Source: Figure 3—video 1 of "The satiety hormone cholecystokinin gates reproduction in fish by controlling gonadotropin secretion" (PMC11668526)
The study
In fish, luteinizing hormone (LH) and follicle-stimulating hormone (FSH) are made by separate pituitary cells. The authors use calcium imaging, hormone measurements and receptor mutants to ask which brain peptides control each cell type.

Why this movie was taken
It compares unstimulated cells with cells given a GnRH analogue. An adult transgenic zebrafish head, with brain and pituitary connected, was exposed from below, perfused with artificial cerebrospinal fluid and imaged on a confocal microscope. LH and FSH cells both express the red calcium sensor RCaMP2 (brighter when calcium rises); FSH cells also express GFP. Left: red/green overlay for identifying LH (magenta) and FSH (green, or whitish where signals overlap) cells. Right: calcium-imaging signal in false colour, apparently dark purple for low to yellow-white for high. Labels read "Basal", later "GnRH". Imaging 4 Hz, played faster; clock in min:sec, 00:01 in the first frame and 06:13 in the last (whether it restarts between parts is unsure). Scale bar is printed "20 mm", presumably 20 µm.

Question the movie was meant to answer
What calcium activity do LH and FSH cells show at rest and with GnRH, in which cells, and how coordinated is it?

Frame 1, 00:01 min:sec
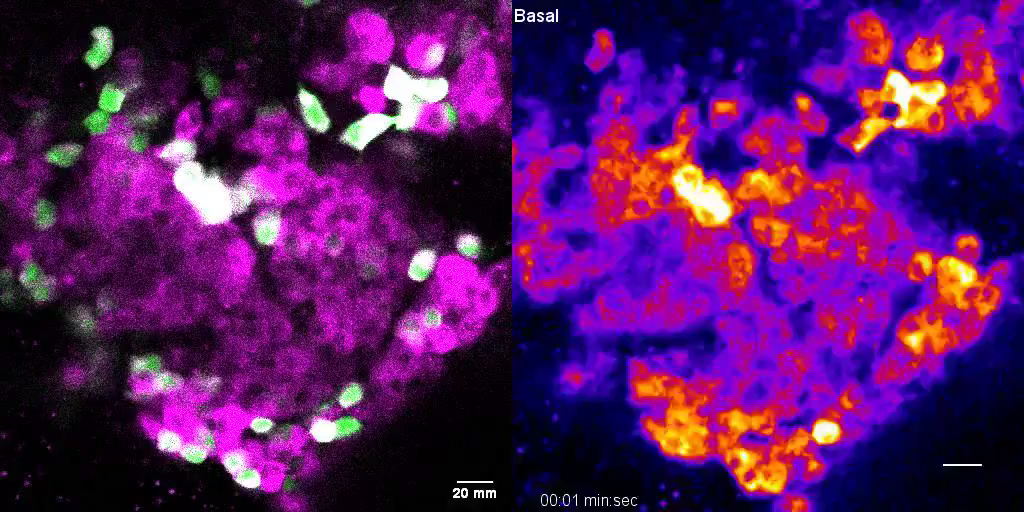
The pituitary here is still connected to the brain and contains two gonadotroph populations. LH cells form a large, closely packed mass with further clusters at its margins, while the GFP-expressing FSH cells lie singly or in small groups, mostly around the edges of that mass. In teleosts, hypothalamic axons enter the pituitary and release peptides such as GnRH close to these cells. From work in other vertebrates and fish, GnRH receptors typically act through Gq and phospholipase C. IP3 then releases stored calcium, calcium entry through membrane channels adds to it, and the rise drives exocytosis of hormone granules. The contacts between LH cells could also let them respond together, whereas scattered FSH cells would have fewer such partners. The experiment will test whether a GnRH analogue raises calcium in both types, and how synchronously.

The gland is now in its basal state, without added GnRH. RCaMP2 signal is uneven: several FSH cells and some marginal LH clusters are brightest, while much of the central LH mass is dim. One frame cannot show whether bright cells are firing, because sensor expression and depth also set brightness. Activity must be judged from each cell's change over time.

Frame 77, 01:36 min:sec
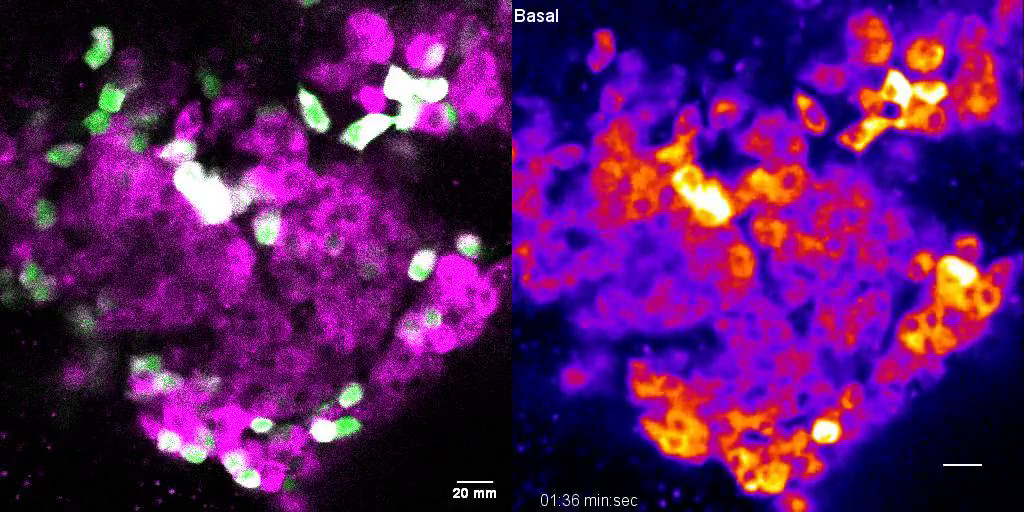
At rest, the LH cells fire spontaneous calcium spikes together in separate assemblies. In the half of the central mass facing the marginal clusters (the near half), cells across roughly 100 µm spike in step until about 00:16, fall silent, then spike every few seconds from 00:51 to 01:12. LH cells across the far half share their own rhythm, with single spikes near 00:14, 00:36, 01:00, 01:16 and 01:27. The adjacent marginal cluster is active from 00:42 to 01:04 and again from 01:20, and the cluster across the gap fires around 00:58 and 01:10. Within an assembly the cells peak within about a second of each other; between assemblies the spikes do not line up.

Such tight, bounded synchrony suggests that LH cells are electrically coupled inside each assembly. Dye passes between neighbouring zebrafish LH cells in other work, evidence of gap junctions (PMC4815020). A separate local input to each group could look similar. Pituitary cells in other vertebrates often fire spontaneously, with calcium entering through voltage-gated channels.

FSH cells show no clear spikes of their own. Some of the brightest change slowly and steadily in opposite directions, more like focus drift than firing, and near-saturation could hide small events.

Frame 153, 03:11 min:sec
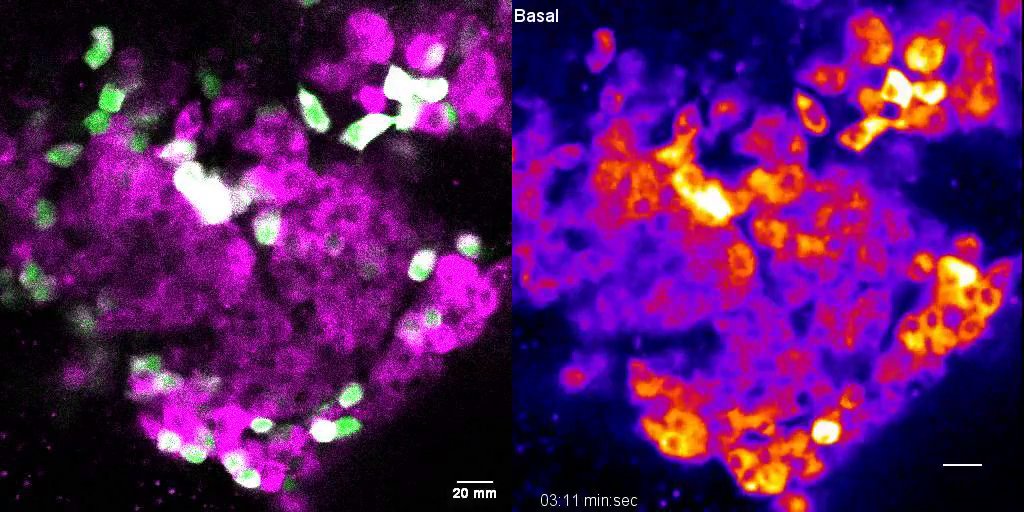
The LH assemblies keep firing at rest, each with its own timing. The near half of the mass is quiet until about 01:44, then spikes every 5 to 10 s through 03:11, with its cells in step. The cluster across the gap fires a long series from 01:41 to 02:25 and then falls quiet. The adjacent marginal cluster is active to about 02:05, largely pauses, and resumes near 02:34. LH cells of the far half spike on a different schedule, including near 02:00, 02:26 and 02:42, and part of the lower cluster has a burst of its own from about 01:44 to 02:12.

These bursts and pauses fit groups of coupled, excitable LH cells that alternate between firing and silence. A focus shift would not produce brief spikes confined to one territory after another. Coupling seems to stop at the borders between assemblies, even at the midline of the continuous-looking mass, so resting activity recruits one assembly but not the gland.

FSH cells again show no clear spikes of their own, including those beside active LH cells, so LH bursts do not visibly recruit them. This provides the baseline for GnRH.

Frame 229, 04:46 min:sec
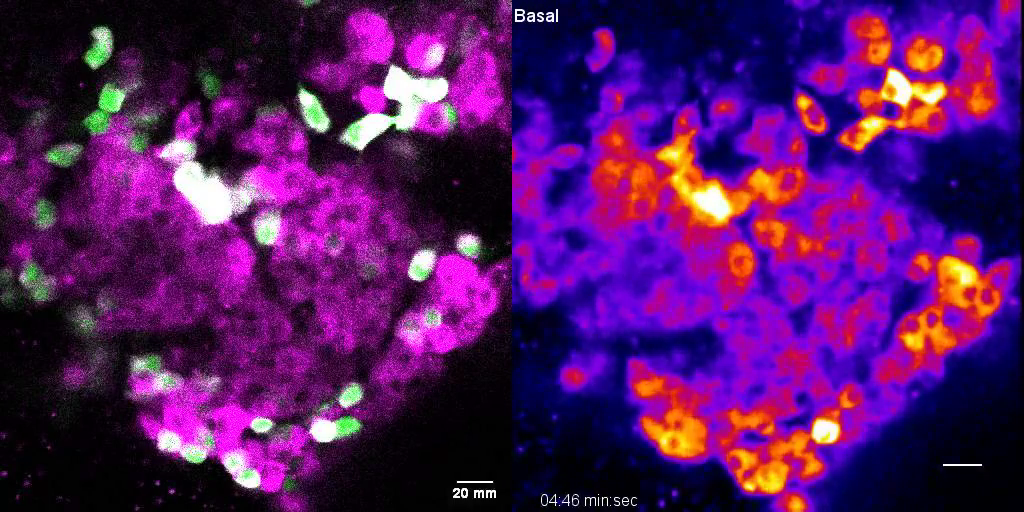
The resting LH assemblies now go silent one after another, while the far half keeps firing. The near half of the mass spikes in step until about 04:22 and is then quiet. The adjacent marginal cluster's activity fades at about 04:10 to 04:15. The cluster across the gap gives one brief burst at 03:14 to 03:20 and nothing more, and the lower cluster has a slow burst from 03:27 to 03:46. LH cells of the far half still spike near 03:24, 04:15 and 04:26.

The return to a stable lower level between spikes and bursts suggests brief calcium entry cleared by pumps, rather than fixed differences in sensor amount. The near half and the adjacent marginal cluster are active over much of the same time and stop within seconds of each other, although their individual spikes do not match. A slow shared influence, such as a modulator or weak coupling, could set their active periods, but one shared stop may be chance. No gland-wide event occurs.

FSH cells show no clear spikes and give no sign that they follow the LH bursts.

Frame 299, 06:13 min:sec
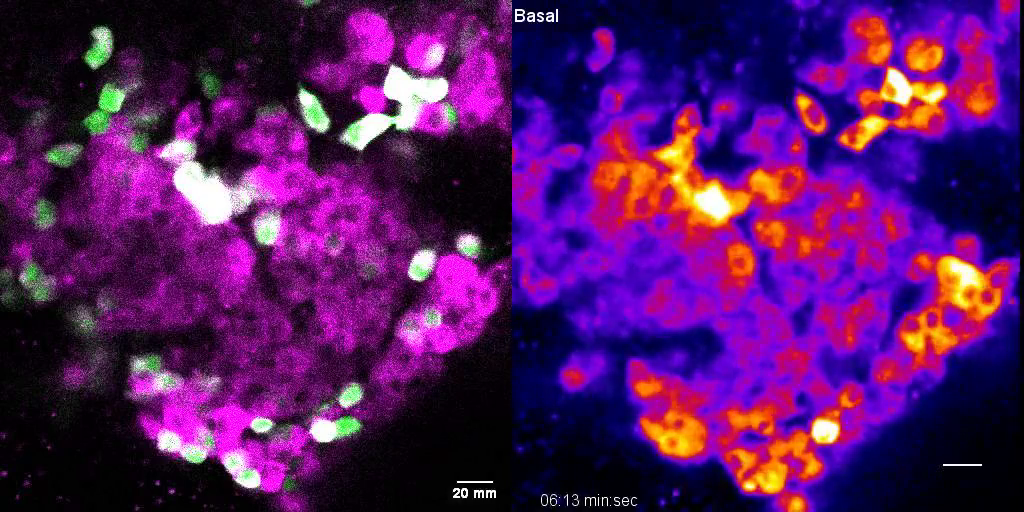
The LH cells stay in their resting mode: a long silence in several assemblies ends, and they resume firing within seconds of each other. The near half and the adjacent marginal cluster remain quiet until about 05:15. The near half then restarts at 05:16, and the marginal and lower clusters follow at about 05:18. The near half spikes in step until about 05:52, while the marginal cluster continues past 06:00. The far half never stops, spiking near 05:10, 05:21, 05:46 and 06:12, and the cluster across the gap stays silent.

The near-joint restart strengthens the case for a slow shared influence on three assemblies, perhaps a peptide or a weak electrical link. The spikes still do not align between them, so each assembly seems to generate its own rhythm. A focus change is unlikely, because the spikes are brief and end sharply at assembly borders.

FSH cells show no clear spikes; slow opposite changes in a few fit drift. The recording is still labelled basal, so six minutes of rest have shown synchronous firing within LH assemblies, no event shared by the whole gland, and nothing yet about the GnRH response.

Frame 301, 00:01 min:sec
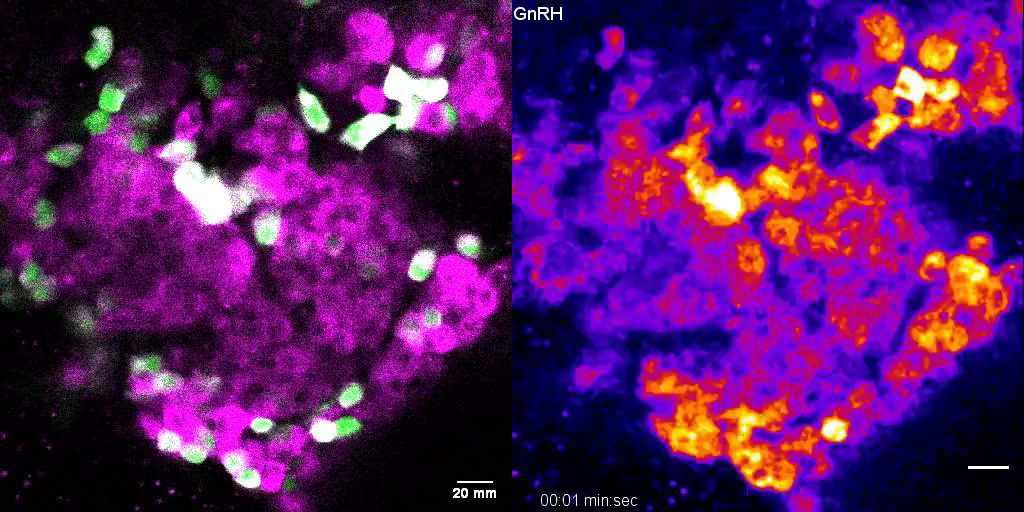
The gland has entered the GnRH part of the recording, but its gonadotrophs show no gland-wide calcium surge yet. The clock has restarted at 00:01, so this is a new recording after an unknown gap, and the moment the analogue reached the cells is not shown.

LH cells in the central mass near the bright FSH group carry somewhat more RCaMP2 signal than at the end of rest, and the lower cluster is brighter too. The adjacent marginal LH cluster is dimmer, while most of the far half is unchanged. Two FSH cells beside that marginal cluster are brighter, whereas the elongated FSH cell across the gap is almost the same. Rises and falls side by side argue against an early response. The tissue has shifted by several micrometres, so a different focal plane probably explains the lasting differences, and continuing spontaneous LH activity could explain others.

If GnRH is only now diffusing in, receptor-driven calcium release probably still lies ahead. This frame therefore serves best as the starting level for each cell.

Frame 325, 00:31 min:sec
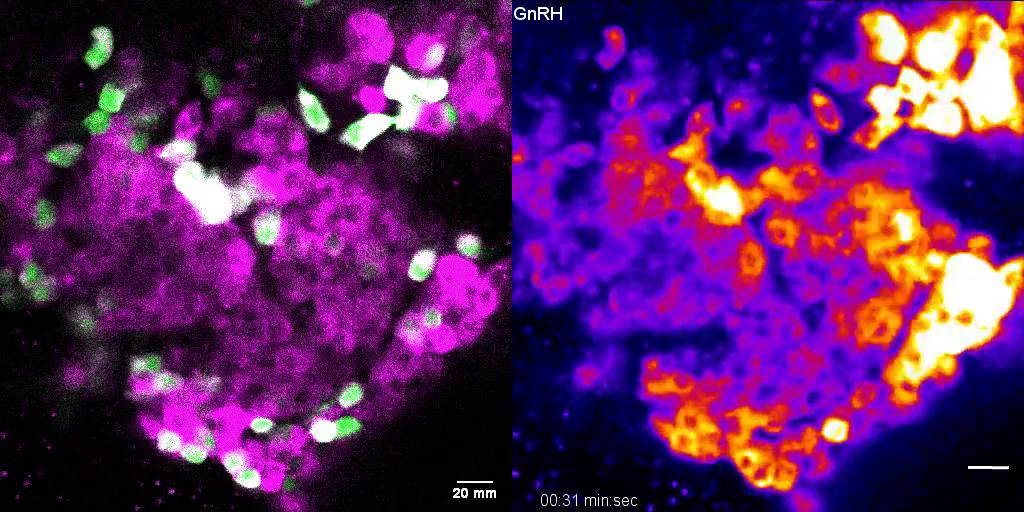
The GnRH analogue now appears to trigger a strong calcium rise in LH cells on one side of the gland. Resting-type activity continues first: the near half of the mass has small spikes in the opening seconds, the adjacent marginal cluster a brief event near 00:09 and the cluster across the gap one near 00:17. By 00:26 all are back near their starting level. The cluster across the gap then rises at about 00:27 and the marginal cluster about a second later. By 00:31 RCaMP2 saturates across both, and the facing edge of the central mass also brightens. At rest these assemblies did not spike in step, so their near-joint rise fits receptor-driven release of stored calcium, with entry through membrane channels probably adding to it.

The rest of the mass and the opposite marginal cluster have not followed. Two separated clusters rising about a second apart suggest that the analogue reached that side first, unless they connect out of plane.

The central FSH group and the elongated FSH cell across the gap show no surge of their own; glare hides FSH cells within the saturated clusters.

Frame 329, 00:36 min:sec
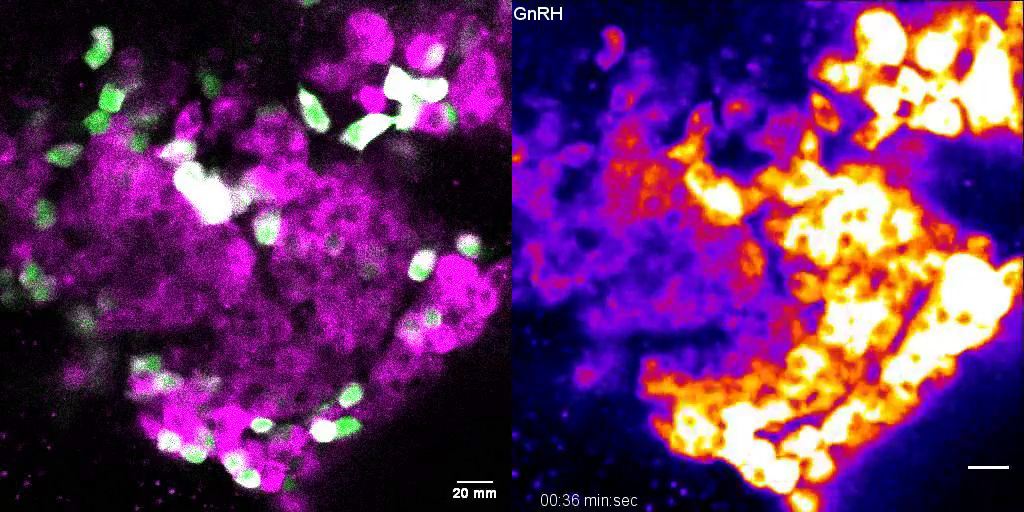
The GnRH response is now sweeping through the LH cells as an advancing front. LH cells at the edge of the central mass facing the marginal cluster saturate by 00:32, their inner neighbours by 00:33 to 00:35, and about half the mass is recruited by 00:36. The far half stays near its starting level. The front moves at about 10 µm/s if the scale bar is 20 µm.

At rest, cells across this near half spiked within about a second of each other, yet the GnRH rise needs roughly 7 s to cross the same cells. Coupling alone therefore does not set the sequence; analogue spreading through the tissue probably does, although a slower relayed signal remains possible. LH cells in the lower marginal cluster saturate by 00:33, while those between them and the front are still dim, which also argues against simple relay through the mass. Early responders stay bright, consistent with sustained release and entry, although saturation hides any decline.

The central FSH group changes little. FSH cells beside the saturated marginal cluster brighten partly, but they lie in its glare, and so do those in the lower cluster, so the surge is clear only in LH cells.

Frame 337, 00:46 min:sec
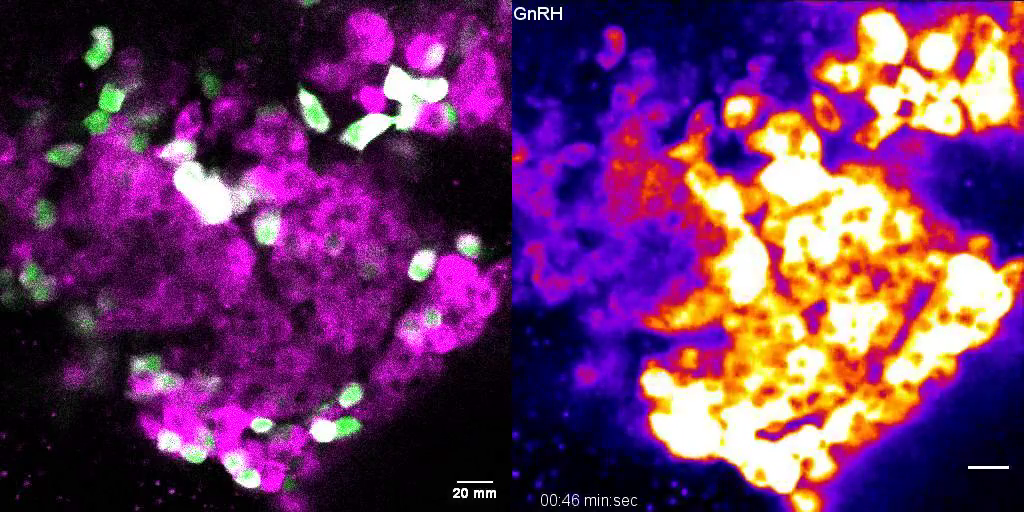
The GnRH response keeps spreading through the LH cells, but the front slows as it crosses the middle of the mass. LH cells bridging the lower marginal cluster and the central mass brighten by 00:40, joining the two active areas, and a group at the mass's midline saturates at the same time. By 00:45 a strip of LH cells along the lower edge of the far half has joined. Overall the front gains roughly 45 µm in ten seconds, about 4 to 5 µm/s, against about 10 µm/s before.

The slowing comes near the border between the near and far assemblies that spiked separately at rest, so weaker coupling there could contribute; analogue penetrating deeper tissue would also slow the front. The midline group shared resting spikes with the far half, yet it fires several seconds before the rest of that assembly, which argues against coupling as the sole pacemaker. The lower cluster, at the gland's edge, leads the mass at the same depth by several seconds, as expected if analogue arrives fastest along the surface. Some early responders in the cluster across the gap and the adjacent marginal cluster are no longer fully saturated, so clearance is probably starting to outpace release and entry.

The elongated FSH cell shows no surge, and the central FSH group changes little.

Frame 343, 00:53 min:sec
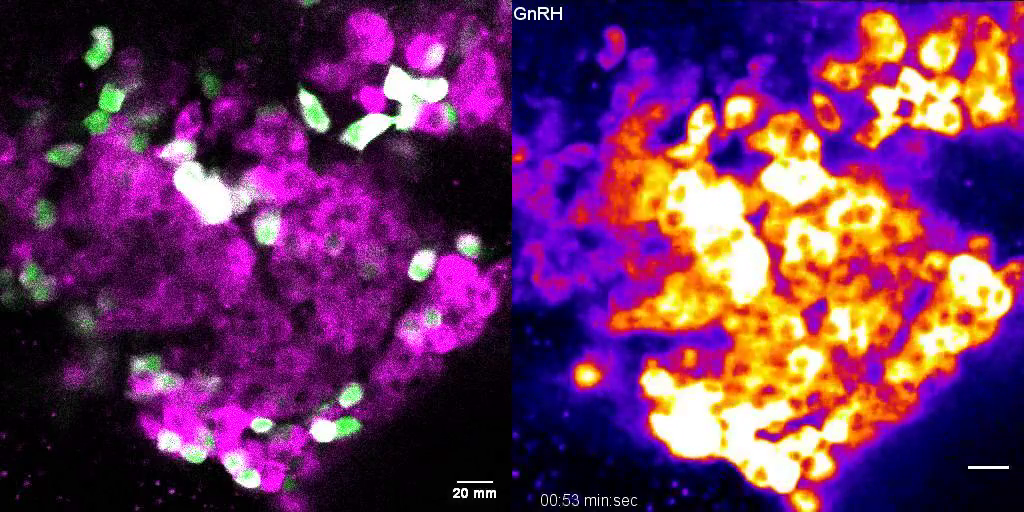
The GnRH response is pushing into the far half of the LH mass while the first responders start to recover. LH cells just beyond the midline group brighten from 00:47 and saturate by 00:50 to 00:53, an advance of roughly 30 µm in seven seconds. That keeps the pace of about 4 to 5 µm/s reached after the midline, and the LH cells furthest out are still low.

An LH cell lying alone beyond the lower cluster fires abruptly by 00:48, with no visible contact to active neighbours. This favours direct exposure to analogue over relay alone, though contacts out of plane remain possible.

Behind the front, RCaMP2 falls across much of the early-recruited half and the cluster across the gap. Recovery thus broadly follows recruitment, as expected if each cell's store release wanes while pumps clear calcium, although many cells remain above their starting level.

Isolated FSH cells beyond the far edge, clear of LH glare, stay flat, and the elongated FSH cell shows no surge; glare now hides the central FSH group.

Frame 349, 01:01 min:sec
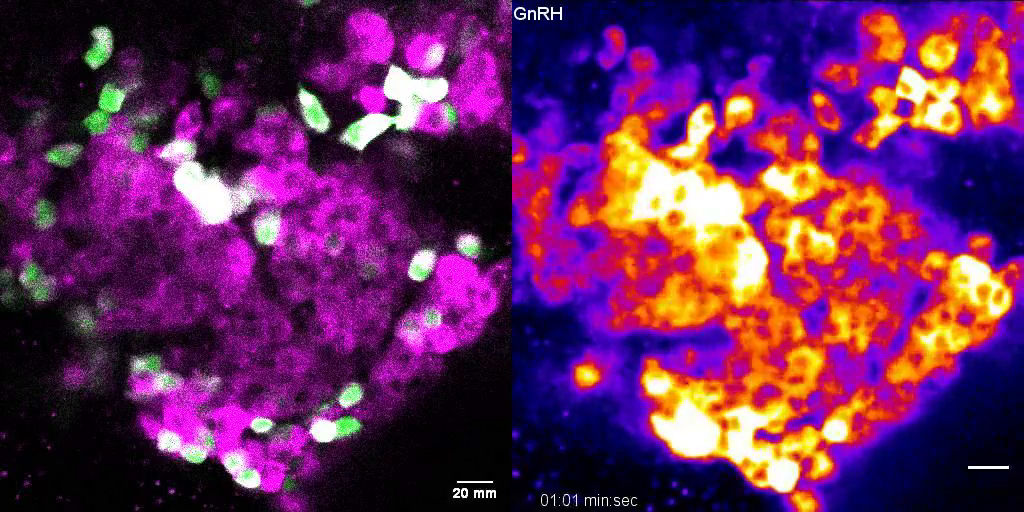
The GnRH response reaches the far margin of the LH mass while clearance takes over behind it. Along the upper edge of the far half, LH cells saturate one after another between 00:55 and 01:01. The saturated zone advances at about 3 µm/s, while weaker rises run ahead of it at about 4 to 5 µm/s, so the onset of the response keeps the pace it has held since the midline. The outermost LH cells, still low at 00:53, rise modestly from about 00:56.

The lower far strip dims after about 00:56 without most of its cells saturating, and cells between it and the upper edge rise only moderately. This graded response probably reflects uneven analogue dose, receptor number or sensor level, rather than an all-or-none wave.

RCaMP2 keeps falling across the early-recruited half and its marginal clusters, consistent with waning store release and continued pumping. Parts of the lower cluster stay saturated, so recovery does not strictly follow recruitment order.

The elongated FSH cell shows no surge. As LH cells fade across the gap, bright FSH cells there stand out again, but they were near saturation at rest, so their response remains uncertain.

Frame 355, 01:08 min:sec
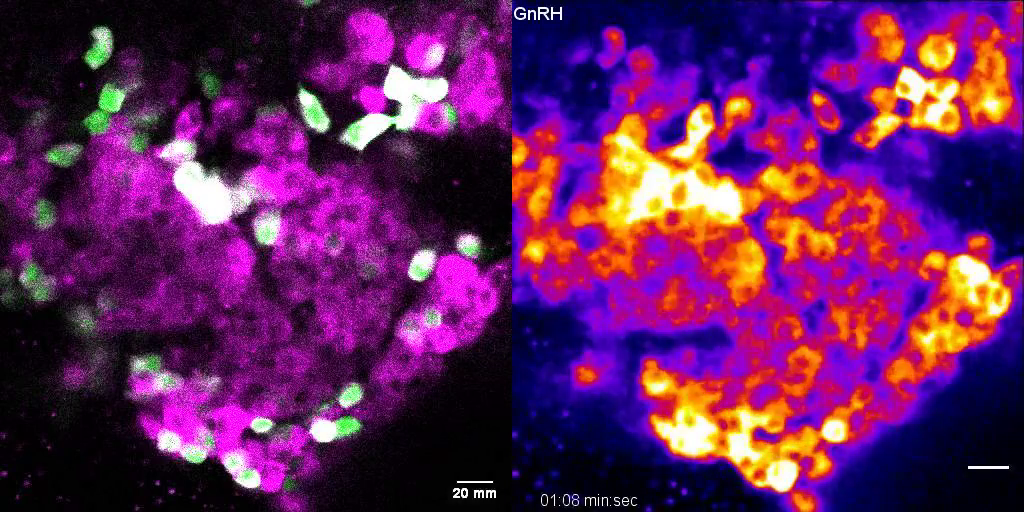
The GnRH response is now ending in much of the LH mass while its last recruits switch on. The midline LH group, saturated since about 00:40, drops out of saturation by 01:06, and the lower far strip and the lone LH cell fade too. Along the upper far edge, LH cells recruited between 00:55 and 01:01 stay saturated. At the outermost margin, small groups without clear GFP brighten from about 01:03, one most clearly by 01:08, so the response is still creeping outward.

The midline group held its peak for about 25 s, and many early responders recovered after roughly 15 to 20 s. This suggests a limited burst in each cell, probably ended by falling IP3-driven release, receptor desensitisation and calcium pumping, even if analogue remains. Parts of the lower and adjacent marginal clusters remain near saturation, so decay varies, and clipping hides its true start.

The elongated FSH cell stays nearly steady; glare still masks the central FSH group.

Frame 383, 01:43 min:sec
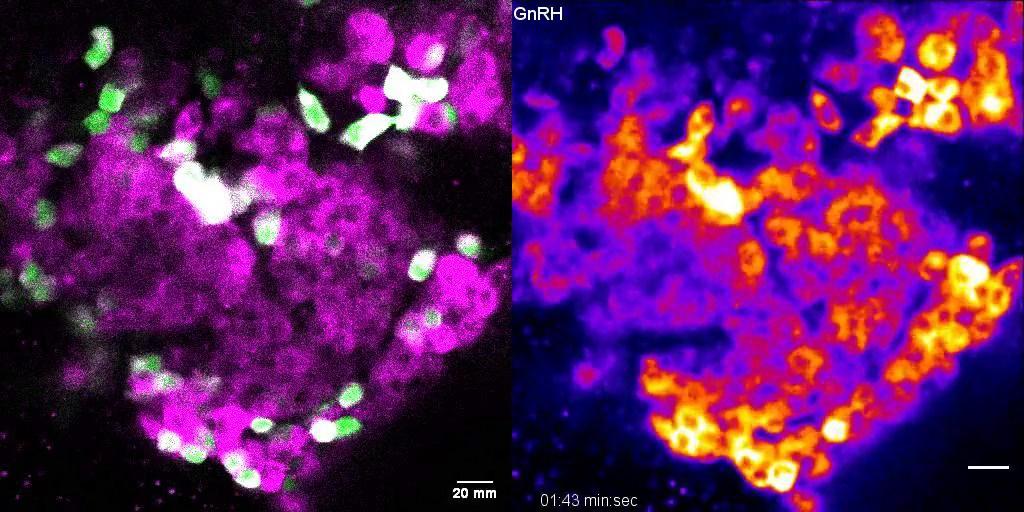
The LH response has passed its peak throughout the gland, and calcium clearance now dominates. LH cells along the upper far edge leave saturation by about 01:20, roughly 20 s after recruitment, then fade more slowly. The small outermost group stays bright until about 01:26 and is mostly dim by 01:32. Late responders thus have bursts about as long as early ones, supporting a limit set within each cell, probably waning store release and receptor desensitisation, although passing or diluted analogue could look similar.

By 01:43 the lower far strip is low, while the marginal clusters remain bright but mostly unsaturated. Some LH cells in the early-recruited half brighten slightly after 01:20, possibly renewed calcium entry or local activity, but too weakly to form a second wave.

With the neighbouring glare gone, the central FSH group reappears much as before the surge. Its sensor is near saturation, so a rise could have been hidden; the elongated FSH cell remains steady.

